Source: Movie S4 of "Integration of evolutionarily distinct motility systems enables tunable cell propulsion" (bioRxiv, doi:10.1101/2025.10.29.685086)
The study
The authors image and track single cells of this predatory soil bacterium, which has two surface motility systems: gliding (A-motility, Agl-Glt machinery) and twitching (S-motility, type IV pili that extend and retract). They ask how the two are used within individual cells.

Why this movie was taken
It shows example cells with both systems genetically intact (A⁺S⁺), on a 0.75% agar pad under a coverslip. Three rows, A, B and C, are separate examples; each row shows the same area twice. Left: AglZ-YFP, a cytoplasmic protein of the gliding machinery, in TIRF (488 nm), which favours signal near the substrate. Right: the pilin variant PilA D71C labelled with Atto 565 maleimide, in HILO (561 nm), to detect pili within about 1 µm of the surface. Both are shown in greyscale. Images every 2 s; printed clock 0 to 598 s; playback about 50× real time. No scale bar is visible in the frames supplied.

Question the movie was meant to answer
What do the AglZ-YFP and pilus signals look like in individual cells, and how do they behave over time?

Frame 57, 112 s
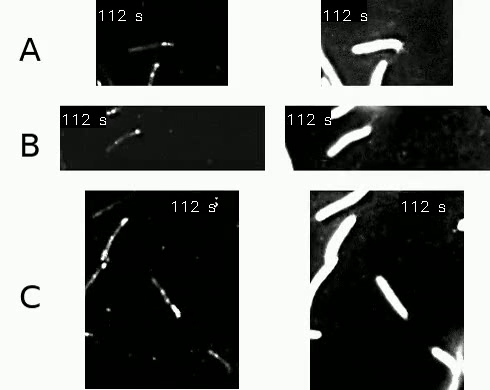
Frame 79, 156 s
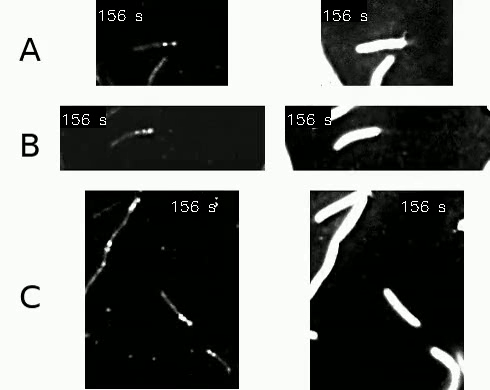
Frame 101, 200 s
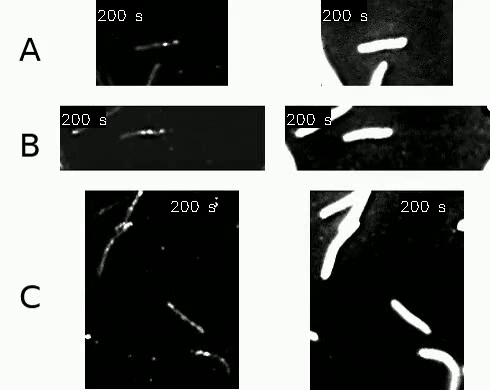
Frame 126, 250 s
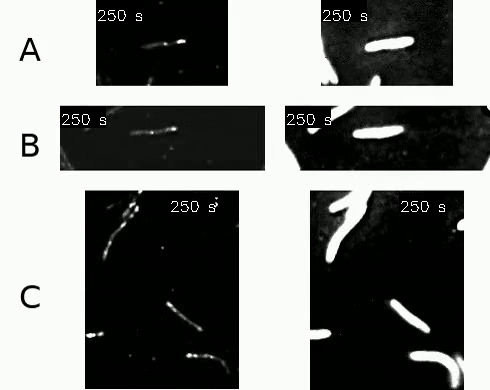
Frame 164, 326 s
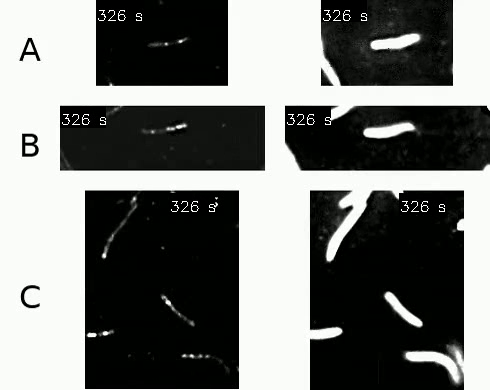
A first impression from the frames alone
Resolved pili are often seen when a cell is slow, stalled or about to stop. Seen: A creeps while its PilA tuft is visible (86-190 s) and hardly moves while extending a thin filament (330-342 s). B has a streak as a run ends (226-244 s), a tuft during a pause (332-348 s) and streaks while stalled (454 and 598 s). C extends a filament during or just after a pause (344-358 s) and slows to about half pace while its tuft is strongest (460-490 s). Counterexamples exist: C has a tuft during steady gliding (40-48 s), and B speeds up with a tuft after about 288 s. Inference: pili may act as tethers, be deployed when gliding loses traction, or stay long enough to be seen only when they are not retracting productively. The last is a detection bias and must be separated from the first two.

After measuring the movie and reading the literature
Visible pili do not consistently mark slow cells
Glowing pili appear on these three bacteria in both slow and fast stretches (8 slow and 10 fast episodes), so the movie gives no good reason to think that visible pili mark slow or stalling cells.

What could not be tested comes first: scoring blind to speed, faster imaging, and mutants lacking pili or retraction. The movie gives three cells, one with two legs, so only a fairly strong link can be excluded.

Myxococcus carries a gliding machine and retractable pili. The first reader thought pili became visible when a cell was slow or about to stop. The pili are real, at the leading poles of 3 of 3 cells, and several pairings hold: A stalls with a tuft at 150-190 s, and C drops from 0.35 to 0.16 px/s at 460-490 s. Others do not: A at 86-130 s moves at 0.20 px/s, and C's filament at 344-358 s accompanies a restart.

Counting all 18 eye-scored episodes, 8 are slower than the leg's median and 10 faster. A and B spend 72% and 59% of frames below 0.1 px/s, so overlap with slowness is expected. The automated signal correlates with speed at rho -0.20, 0.35, 0.46 and 0.10; combined 0.18, p 0.10. An injected slow link of rho about -0.4 was found in 40 of 40 runs, one of -0.16 in only 12 of 40.

Results against my reading: A has 3 of 4 episodes slow, and rho -0.30 (p 0.06) if its edge-contaminated end is kept. After eye-scored pili, speed falls over 30 s in 4 of 4 legs (p 0.003, uncorrected). That fits 'about to stop', but pili there were scored more often at high speed, from which speed tends to fall; adjusted for present speed p is 0.35, and the automated signal shows p 0.93 unadjusted and 0.60 adjusted. Signs stay negative, so a weak effect is possible. Some tests instead favour faster movement with pili (p 0.04), also uncorrected.

Other movies decide little. S6 correlations are positive in 2 of 2 scored cells, but one reverses after 300 s. S3 is too crowded. The A-S+ cell in S5 shows pili and stays still.

I read the pattern as base-rate coincidence (about 70%), for these three cells. Tethering, traction rescue and detection bias remain untested as mechanisms, but lose their premise.

Figs 2-4, S1, S2, S4 and 1h-m were viewed. The paper plots AglZ clusters against speed, but not, as far as I found, visible pili. It does say pili can be deployed without propelling. The nearest opened paper, PMC7668184, shows labelled pili pulling twitching cells. What is left is a null result, not new biology.

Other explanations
1. Pili as tethers or brakes, slowing following their appearance (about 8%). For: A 150-190 s, C 460-490 s; speed falls within 30 s of eye-scored pili in 4 of 4 legs. Against: not significant after adjustment for present speed (p 0.35) and absent with the automated signal unadjusted (p 0.93); B and C have pili in runs.
2. Pili deployed when gliding loses traction (about 4%). For: C's filament at 344-358 s follows a pause. Against: lagged correlation with earlier speed is positive, not negative, in most legs (rho at 40 s after speed 0.26, 0.16, 0.13, 0.34; combined 0.22, p 0.10); B at 400-440 s is stalled with little pilus signal (16).
3. Detection bias, productive pili missed at 2 s (about 5% as a cause of a real slow link). It predicts more visible pili when slow, not seen overall; very brief retractions are untested.
4. Opposite link, visible pili with faster movement (about 13%). For: C outbound p<0.01; slowest-30% deficit p 0.04; lag +/-20 s p 0.06-0.07. Against: same-time p 0.10, uncorrected multiple tests, A opposite, S6A reverses after 300 s.
5. Image artefact: halo, neighbours and panel edge spoil S3 and A after 560 s, but do not explain the seen tufts.

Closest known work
Nearest: PMC7668184 (opened, passages): same PilA D71C labelling in M. xanthus, dynamic pili at the leading pole pull moving cells and swap poles at reversal. Differs: carboxymethylcellulose, twitching, no slowing link. Left as new: only a within-cell null test in three cells on agar, no new biology.
Source preprint (opened): pili deployed without propulsion in A-S+; no pilus-speed analysis found.
PMC4731782 (opened, passages): M. xanthus cells tethered by pilus tips stand upright without lateral movement; pili inferred, methylcellulose.
PMC13584747 (opened, passages): PilU, calcium and S-motility; no pilus visibility against speed in the passages read.
PMC11178785 (opened, passages): pilus retraction in Sulfolobus; other organism.
PMC7519303 (abstract only): one-pole pili, switching at reversal.

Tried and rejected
My first draft said that cells are no slower with pili across the movie and that no lag has a consistent sign. Both were too wide: A is slightly slower with pili, and at 40 s after speed all 4 legs are positive (p 0.10). First segmentation merged A with a neighbour (redone). First pilus signal was mostly halo (replaced in a check by angular contrast at 3-9 px, agreement with eye scoring rho 0.60-0.75). S3 metric spoiled by crowding; its only p<0.05 pole (rho -0.56, p 0.04, in favour of the claim) has a neighbour touching the sector, and S3 agrees weakly with S4 for cell C (rho 0.22). In S5 the metric barely registers the long thin filament seen by eye. First S6 speeds were unsigned; repeated signed. Cell A after 550 s dropped (panel edge); included, A's rho is -0.30, p 0.06, in favour of the claim.

